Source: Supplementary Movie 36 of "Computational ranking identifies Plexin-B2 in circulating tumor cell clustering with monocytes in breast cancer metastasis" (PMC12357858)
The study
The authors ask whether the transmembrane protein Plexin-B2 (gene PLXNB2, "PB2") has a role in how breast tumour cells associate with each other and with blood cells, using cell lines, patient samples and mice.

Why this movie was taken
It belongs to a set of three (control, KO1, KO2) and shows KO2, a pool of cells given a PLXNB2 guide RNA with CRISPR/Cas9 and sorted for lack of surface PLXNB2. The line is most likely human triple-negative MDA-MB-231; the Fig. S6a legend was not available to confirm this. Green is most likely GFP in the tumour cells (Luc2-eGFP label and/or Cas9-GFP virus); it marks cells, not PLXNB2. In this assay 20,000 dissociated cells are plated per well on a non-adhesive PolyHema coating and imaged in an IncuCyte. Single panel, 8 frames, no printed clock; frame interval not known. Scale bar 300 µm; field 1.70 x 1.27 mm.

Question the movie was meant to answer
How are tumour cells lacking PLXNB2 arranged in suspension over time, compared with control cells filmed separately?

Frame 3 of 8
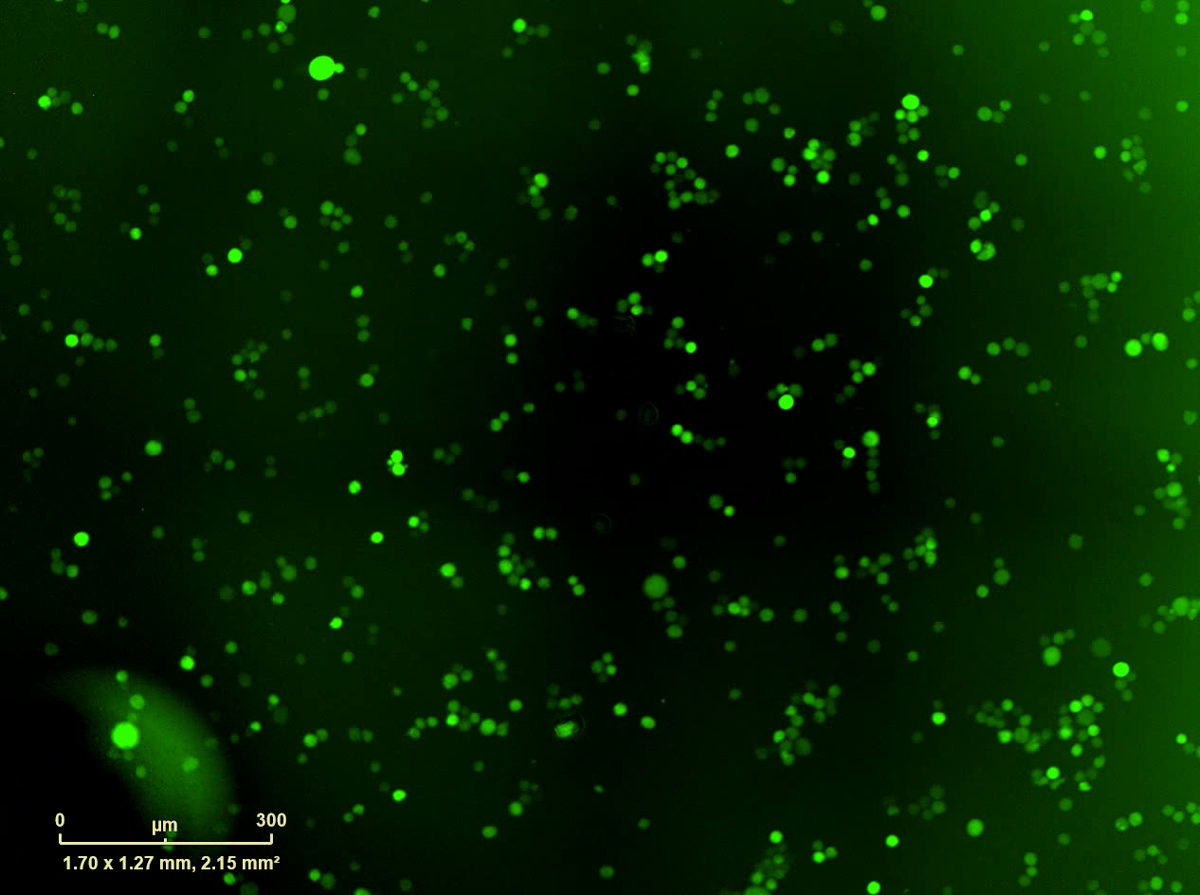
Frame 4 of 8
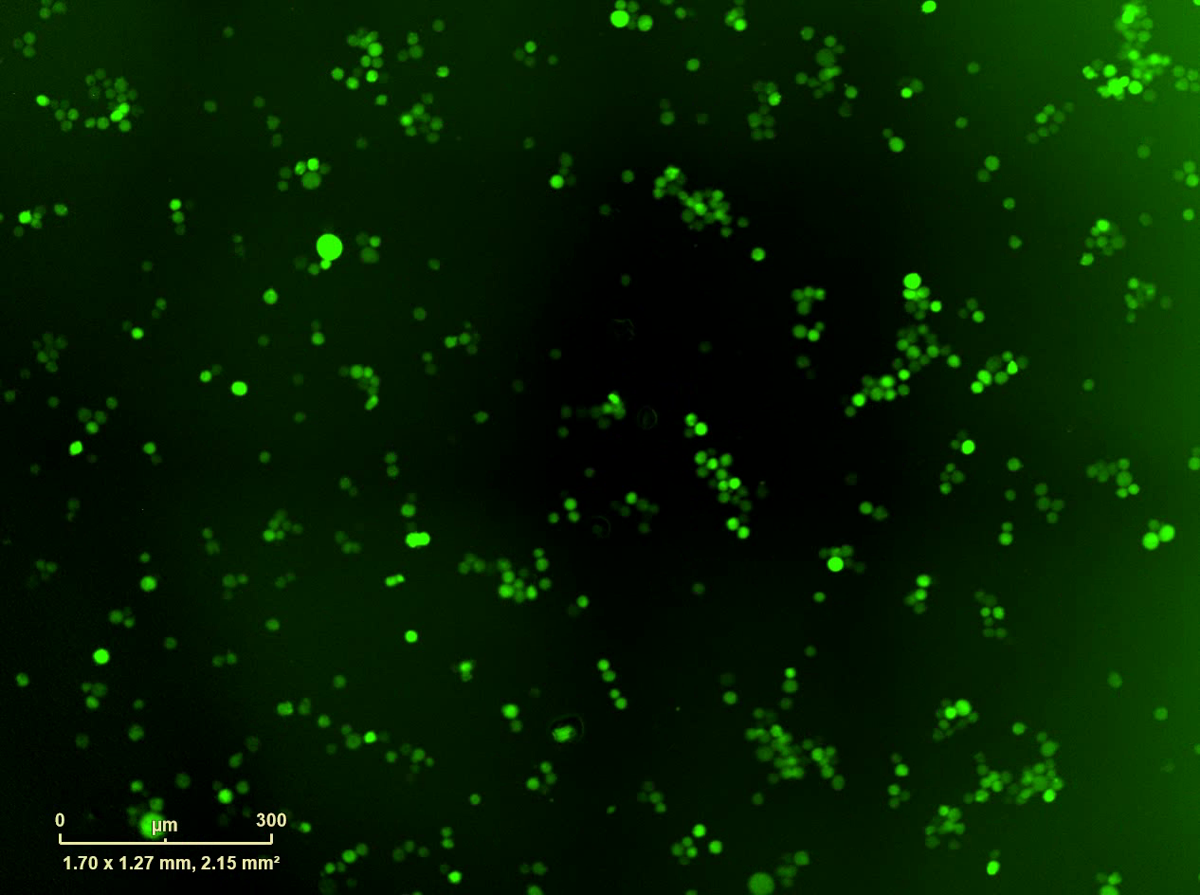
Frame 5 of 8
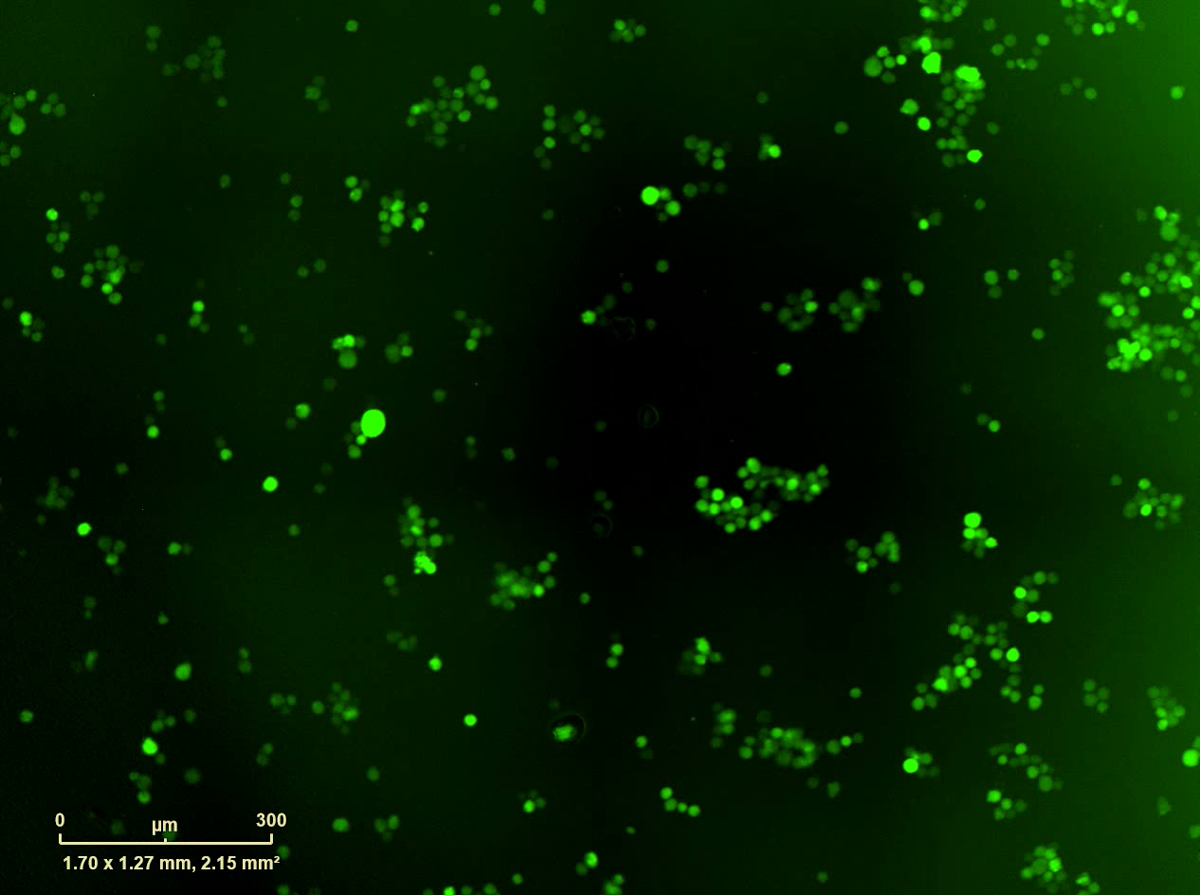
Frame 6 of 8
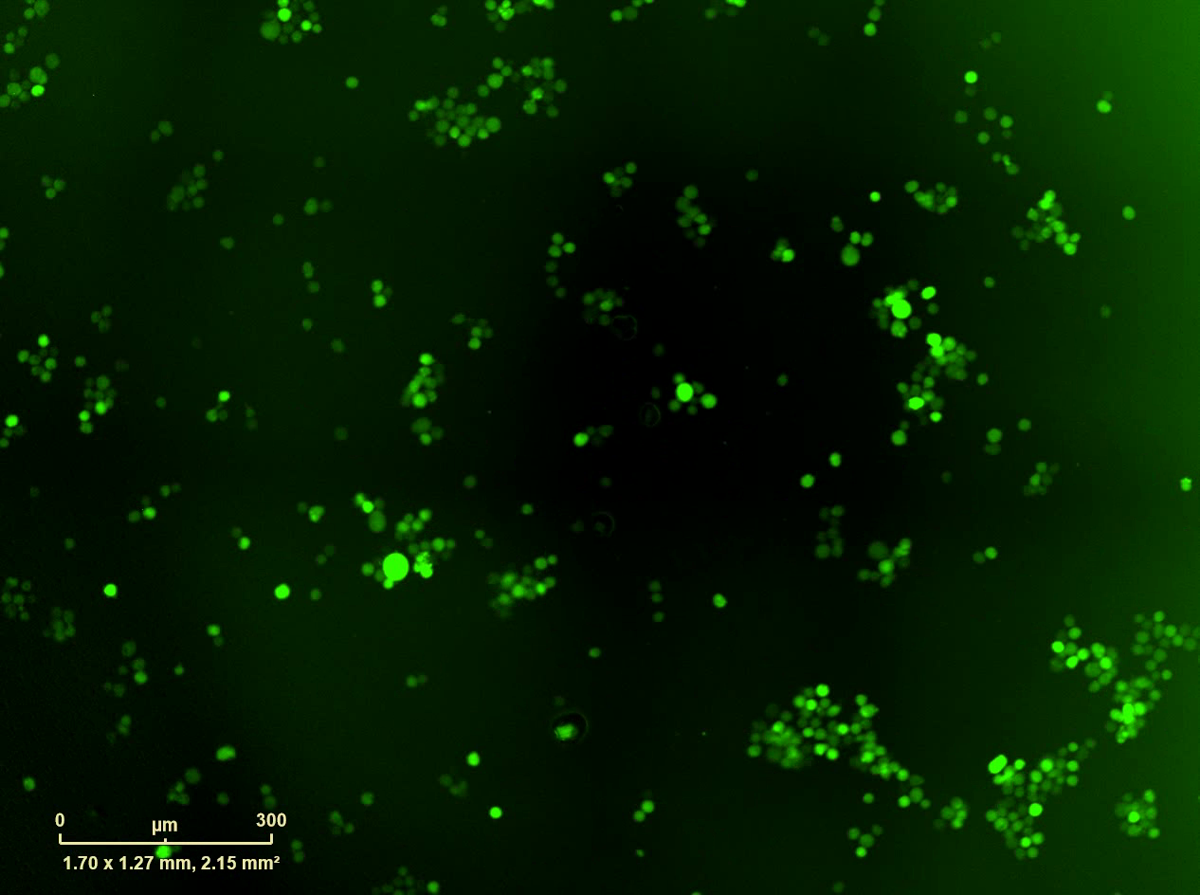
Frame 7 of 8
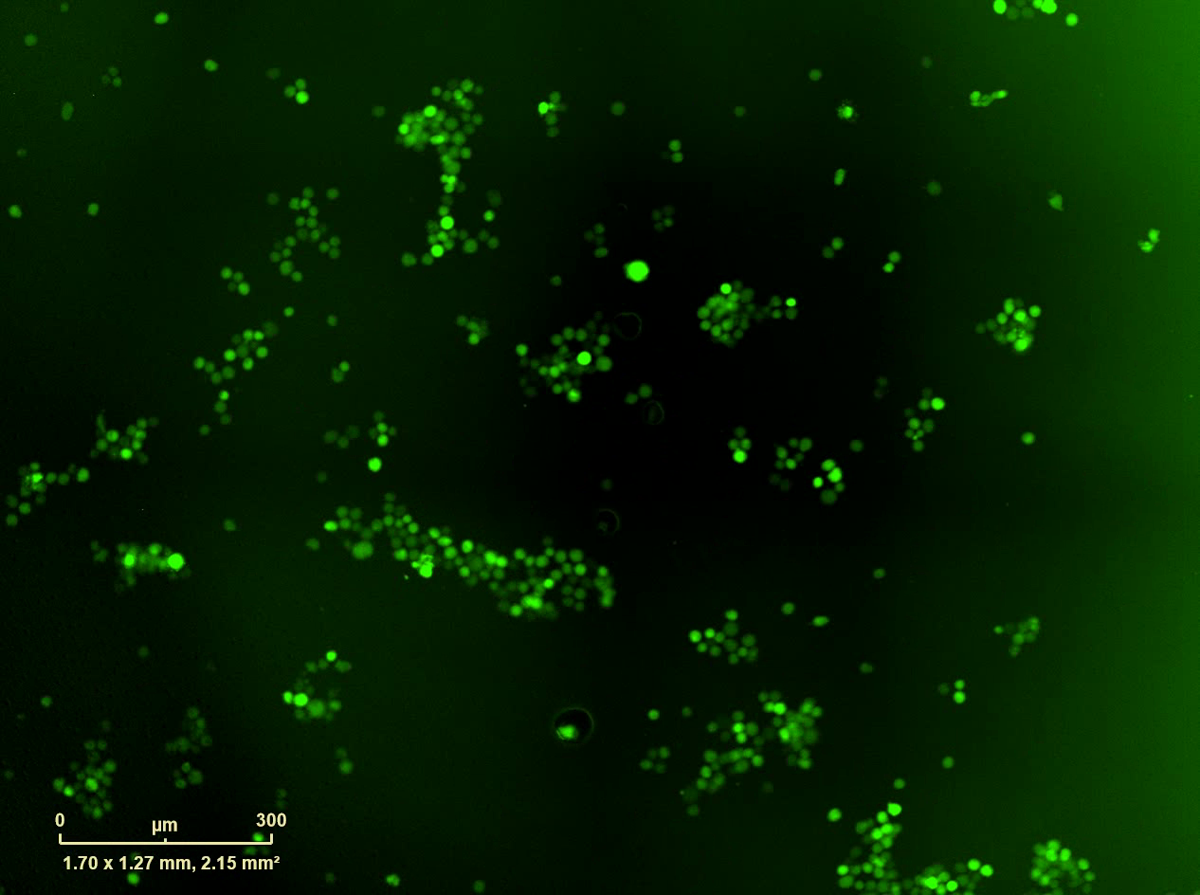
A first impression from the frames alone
Fixed sites may seed clusters, with growth in one late jump rather than cell by cell. In the frames, one elongated group holds nearly the same position from frame 4 to frame 6 while other groups travel hundreds of micrometres past it. It gains few cells until frame 7, when a band of roughly 70 to 90 cells covers the site. Adding singles one at a time should give gradual growth, so a jump suggests that one or more preformed aggregates snagged there. Cells without surface Plexin-B2 may thus owe their largest assembly to a local hold on the substrate as well as to cell-cell adhesion. In general, PolyHema coatings can be uneven, and residual integrin or matrix contacts can anchor cells. The anchoring mechanism is inferred. The band could also have drifted in whole and come to rest over the site.

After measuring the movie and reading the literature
A parked clump merges with other clumps
In one well of breast cancer cells lacking Plexin-B2, a clump that had stopped drifting ended up inside the largest band of cells, but 3 of the 6 big clumps seen in that well had no parked predecessor and most parked clumps in the other movies did not grow, so parking is not shown to cause cluster growth.

The first reader saw a clump of Plexin-B2 knockout cells stay put while others drifted, then found a large band at the same place, and proposed that fixed sites seed clusters. The experiment this needs, short-interval imaging with a release test, cannot be run here, and the counts that can be made mostly go against a general rule.

The stay is real for this clump. Clump B moved about 10 um and then 3 um between frames 4, 5 and 6, when the typical cluster could not be matched at its own position. Its right-hand cells are still visible in the band at frame 7. It was loose between frames 3 and 4. The bright pair is another object at frame 4; from frame 5 a clump, A, is fixed. The stage did not move, and frame 8 repeats frame 7. As a count over the field, though, strictly held clusters (2 of 104) are no commoner than false matches (7 of 523).

The single late jump belongs to B alone. The band's box runs 24, 24, 27, 31, 34, 49, 78 cell areas, with the A half growing one interval before the B half. Clusters of 50-61 are already present at frames 5 and 6, so merging gives steps without a seed.

For seeding: both of the two largest KO2 clusters at frame 7 include a clump that had stayed near its place; the second was one I first took for a counterexample. The second largest control aggregate and the largest KO1 aggregate also grew roughly in place. Against it: 3 of the 6 large KO2 clusters at frames 5-7 had no more than chance overlap with the frame before. Held cluster C stays near five cells and fixed object F gathers none. Strictly held clusters doubled in 1 of 2 KO2, 0 of 6 control, 1 of 21 KO1 and 0 of 57 KO+siCon intervals. The largest control cluster, and less clearly the siCon one, are not where a cluster was before. The KO+siCon well, nearly all parked, has the smallest clusters.

The best reading is ordinary merging, with two neighbouring resting clumps joined by others. What stopped them, and whether clumps or singles filled the gap, is not seen. The paper does not discuss parked sites or merging; Fig. S6b plots KO2 as flat but Fig. 3k as rising, so knockout clustering itself is known. Cluster coalescence and the link between movement and aggregation on poly-HEMA are in print. What remains is one event in one well, which I score low.

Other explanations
1. Fixed sites seed or catch the largest clusters: about 12%. For: the two largest KO2 clusters at frame 7 (2 of 2) include a parked clump; control second largest, 52->202 at (834,149)->(771,125), and KO1 largest, 51->100 at (330,190), are near where they were. Against: 3 of 6 large KO2 clusters without a held predecessor; KO2 cluster C (474,332), held 5->6->7 (NCC 0.90, 0.84), stays at 4.4-6.4 cells; fixed object F gathers none; strict held clusters doubled in 1 of 2 KO2, 0 of 6 control, 1 of 21 KO1 and 0 of 57 KO+siCon intervals; the largest control cluster (313) has backward overlap 0.16 against chance 0.22-0.26, and siCon's (454) 0.22 against 0.19 in one null and 0.28 in another, i.e. not clearly above chance. KO+siCon, where nearly all is parked, has the smallest clusters (max 22). 'Stationary' could also be a result of size rather than a cause.
2. The band drifted in whole: about 3%; A and B's right-hand cells are there before and after.
3. Chance persistence: about 6%. Two strict passes in 104 are no more than expected, but B is persistent over two intervals and A is fixed at 6->7.
4. Active convergence of clusters: about 4%; not testable here.

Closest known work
Nearest: PMC7787963 (opened), fibroblasts on poly-HEMA and agar flat wells filmed for 6 h; slower PKN2-null cells aggregate less. Same: low-attachment flat wells, aggregation within hours, movement linked to aggregation. Differs: fibroblasts, no parked clumps. What is left as new is one descriptive event: a parked clump being absorbed into a larger band in a Plexin-B2 knockout well.
PMC4607978 (opened): tumour clusters coalesce in 3D, rates measured, explained by chemotaxis; longer times, no fixed sites in passages read.
PMC4366230 (opened): aggregates coalesce in Matrigel through cells anchored to an aggregate; gel, days.
PMC5828067 (opened): kinetics of MCF7 clustering without anchorage; no fixed sites in passages read.
PMC8358442 (not opened, summary): coalescence of suspended ovarian cancer spheroids. Two searches on seeding by fixed sites found no match.

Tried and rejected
Phase correlation for stage drift gave 0 but is dominated by fixed shading; fixed object F used instead. Peak-by-peak matching missed B but found clear control cases (matches 0.88-1.0). Peak counts undercount packed clumps (B 8-10), so area was used. My earlier use of the (450,172) cluster as an example of a jump away from any held site was wrong: its clump is recognisable in place at frames 4-7, and it is now counted for the rival. The loose overlap test calls siCon 8 of 8 held clusters doubled, but the strict test finds none held there, so the loose doubling counts are inflated. KO1 frames 4-8 are out of focus; KO+siCon shifts by about 55 px at 6->7. An illuminated arc at lower left inflates the 'largest' cluster at frames 1-3 in a check.

